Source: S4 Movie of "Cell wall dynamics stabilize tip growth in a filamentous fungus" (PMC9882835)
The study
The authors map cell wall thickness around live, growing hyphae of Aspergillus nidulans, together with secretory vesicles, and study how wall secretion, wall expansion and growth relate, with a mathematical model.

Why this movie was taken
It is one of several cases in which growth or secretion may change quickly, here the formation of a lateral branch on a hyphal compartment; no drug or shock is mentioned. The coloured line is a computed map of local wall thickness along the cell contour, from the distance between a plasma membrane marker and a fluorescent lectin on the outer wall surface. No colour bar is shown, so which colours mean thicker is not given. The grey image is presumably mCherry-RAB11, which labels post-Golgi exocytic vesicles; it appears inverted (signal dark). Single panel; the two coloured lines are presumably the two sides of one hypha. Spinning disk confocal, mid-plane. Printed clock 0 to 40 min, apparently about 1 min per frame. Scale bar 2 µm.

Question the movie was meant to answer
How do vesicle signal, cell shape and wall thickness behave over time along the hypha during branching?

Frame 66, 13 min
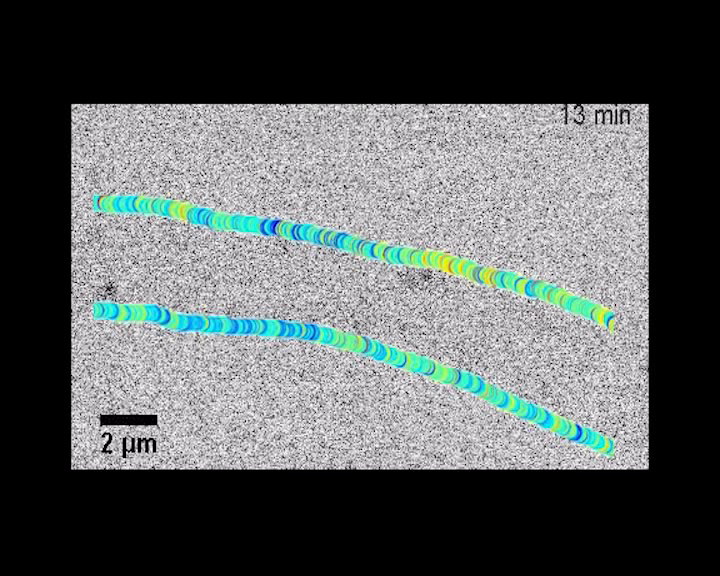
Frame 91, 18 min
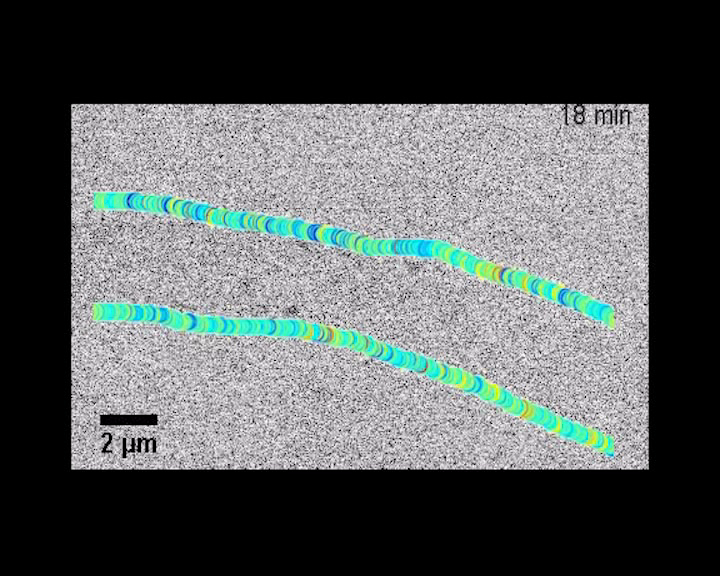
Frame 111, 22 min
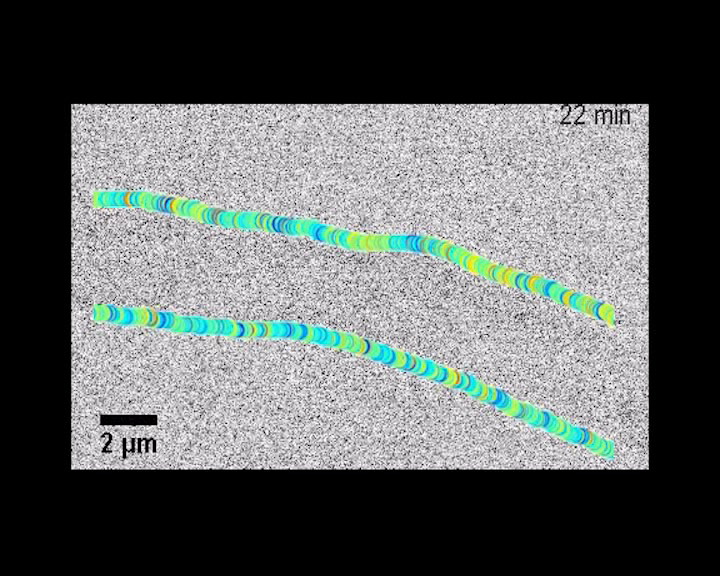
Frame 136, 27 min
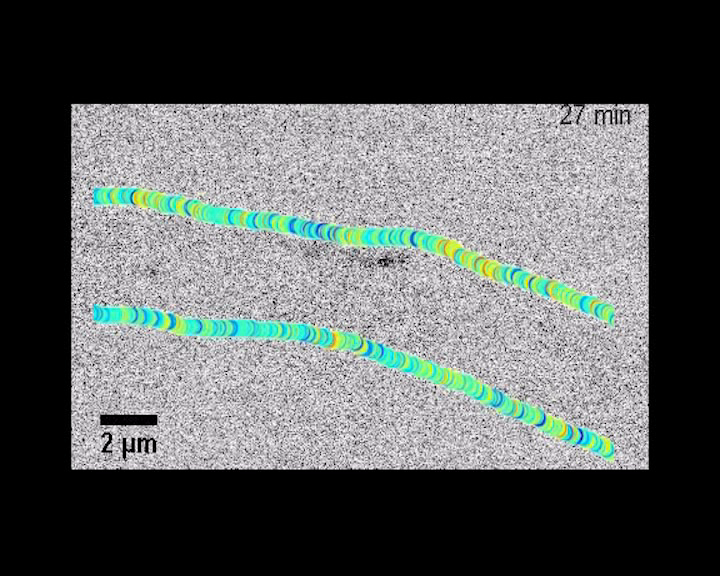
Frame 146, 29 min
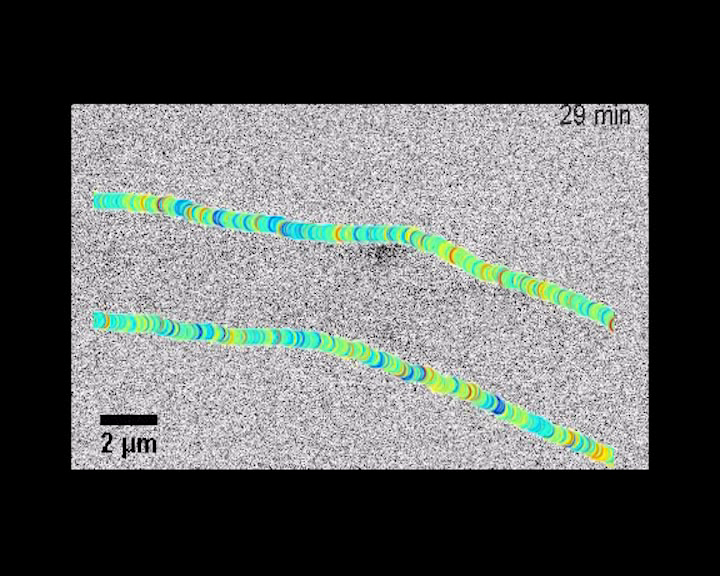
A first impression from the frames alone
Branching runs in two stages: one vesicle burst and a small bulge, a near-stall, then fast growth with a lasting pool. Seen: a strong cluster at 10 min, wall lifting from 12-14 min to about 0.45 µm by 18 min, little crest advance until about 27 min, then about 0.2 µm/min once the pool is present every minute from 30 min. The wall therefore yielded and then almost stopped for about ten minutes while no lasting focus was visible. Inference: a pulse of delivered enzymes may soften only a limited patch, which is used up unless delivery is renewed. The stall would then be a built-in safety that keeps a poorly supplied wall from expanding, and commitment would be a separate, later switch.

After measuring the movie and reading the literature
Early bulge creeps sideways before the branch takes off
In the one branching cell filmed, the crest of the early bulge nearly stopped rising for about nine minutes, but the bulge kept growing: its first side slowed while the other side expanded, roughly where a weak cluster of secretory vesicles was later seen.

A lateral branch must start on a mature side wall. The first reader saw one vesicle burst, a small bulge, ten minutes of near-arrest without a focus, then fast growth, and proposed that softening runs out unless delivery is renewed. Everything below is one branch in one cell; no other opened movie (0 of 3) shows a lateral branch, and nothing here tests cause.

Part of it is in the pixels. A strong flash occurs at 10 min and the crest reaches 0.41 µm at 18 min. The crest slows from 0.045 to 0.012 µm/min until 27 min, then later runs at 0.205. The slowing holds in 9 of 9 edge and reference choices.

But crest height is the wrong summary. Bulge area grows at 0.122 µm²/min before the 'stall' and 0.099 during it, though it may fall at 23-27 min (0.027-0.107 across choices). Growth has moved: the right shoulder falls from 0.046 to 0.021 to 0.001 µm/min, while about 2 µm to the left speed goes from 0.005 to 0.038 to 0.035. The left edge advances about 2 µm; the right hardly moves.

Nor is it one burst and then nothing. Signal exceeds the flank limit at 10-13, 15 and 16 min and every minute from 23 min; at 14 and 17-22 min it is undetectable, and weak supply cannot be excluded.

A wandering focus is the best available account, but several measurements resist it. Left-side growth starts before a focus is detected there. The vesicle centre moves back to the right at 19-22 min, and its overall 1.1 µm shift (p=0.02) leans partly on the single 10-min flash. A shifted spatial match is as good as the true one, the time-shift result (0.47 against 0.41 at most) is near p=0.05, and no lag is resolved. The right flank also moves again by 28-32 min. Apparent width drifts, so focal change remains possible.

The source paper already says that patches fluctuate in intensity and position before stabilising. Fig 5B appears to start after the early bulge of this cell, and the seven-cell average shows almost no strain before emergence. S6A, which shows branching examples, was not supplied. Exploration before stabilisation is known in mating fission yeast.

The safety stall and separate switch are therefore not supported. Left as new is a modest, single-cell detail: the wall deforms, and its growth zone moves sideways, while the secretion site is still settling.

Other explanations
Shares below are for what mainly accounts for the crest plateau; the wandering focus has 0.55.
1. A true stall, softening used up, then a commitment switch (0.17). For: crest rate falls about fourfold; right side decays to ~0 by 23-27 min after the focus left; area may slow at 23-27 min. Against: area and left side keep expanding; focus detected every minute from 23 min, inside the claimed stall. Right-side growth resumes as the dome rises (x=440: 0.081 µm/min at 28-32 min), so local loss is not permanent. Enzymes, abortion and a switch are untested.
2. Focus/z drift or an out-of-plane branch or focus (0.15). For: apparent width rises 3.68 to 4.24 µm over 0-34 min, then drops at 35 min; the 17-22 min gap could be a focus out of plane. Against: flanks stay registered and the change is local and asymmetric. No z-stack, so not excluded.
3. Smooth start-up by growth-secretion feedback as sole account (0.08). For: the authors' model rises smoothly. Against: the crest has a plateau; the model has no lateral position.
4. Tracing or reference artefact (0.03). Against: 9 of 9 reference choices agree.
Remainder (0.02): other.

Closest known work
Nearest: PMC9882835 (source; opened). Same: patches fluctuate in strength and position, then stabilise, then growth rises. Left as new, in 1 cell: the wall already deforms during this phase, its growth zone moves about 2 µm sideways, and crest height plateaus while area grows. S6A unseen.
- PMC6070293 (opened): fission yeast mating patches vanish, reappear elsewhere, stabilise, then growth begins. Same: exploration before commitment. Differs: Ras1/Cdc42, pheromone-guided; no wall displacement under exploring patches in the passages read.
- PMC12387980 (opened): Neurospora lateral branches (n=17) elongate at 2.23 µm/min with an endocytic cap and 12.0 with a collar. Same: two rates. Differs: later, faster stage, endocytic marker, no early pause.
- PMC8304394 (opened): Arp1 moves to a branch site before growth. Differs: no wandering, no wall measurement.
- Abstract only: PMC3240611 (growth zones in fission yeast spheroplasts). Spore outgrowth and growth-polarity feedback papers were searched for and not retrieved, so prior reports may be missed.

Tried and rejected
- Crest height alone: gives a convincing stall but misleads, because growth moves sideways.
- Lead-lag of vesicle signal and growth: not resolved.
- Spatial-shift null: failed, 0.56 observed against a highest 0.58; exact co-location is not claimed.
- 'Abandoned patch stays stiff': rejected, x=440 moves again at 0.081 µm/min by 28-32 min.
- Wall thickness colours: not analysed.
- S2 (steady tip), S3 (post contact) and S5 (sorbitol): viewed, not measured; none tests lateral branching. S1, S6, S7 not opened.

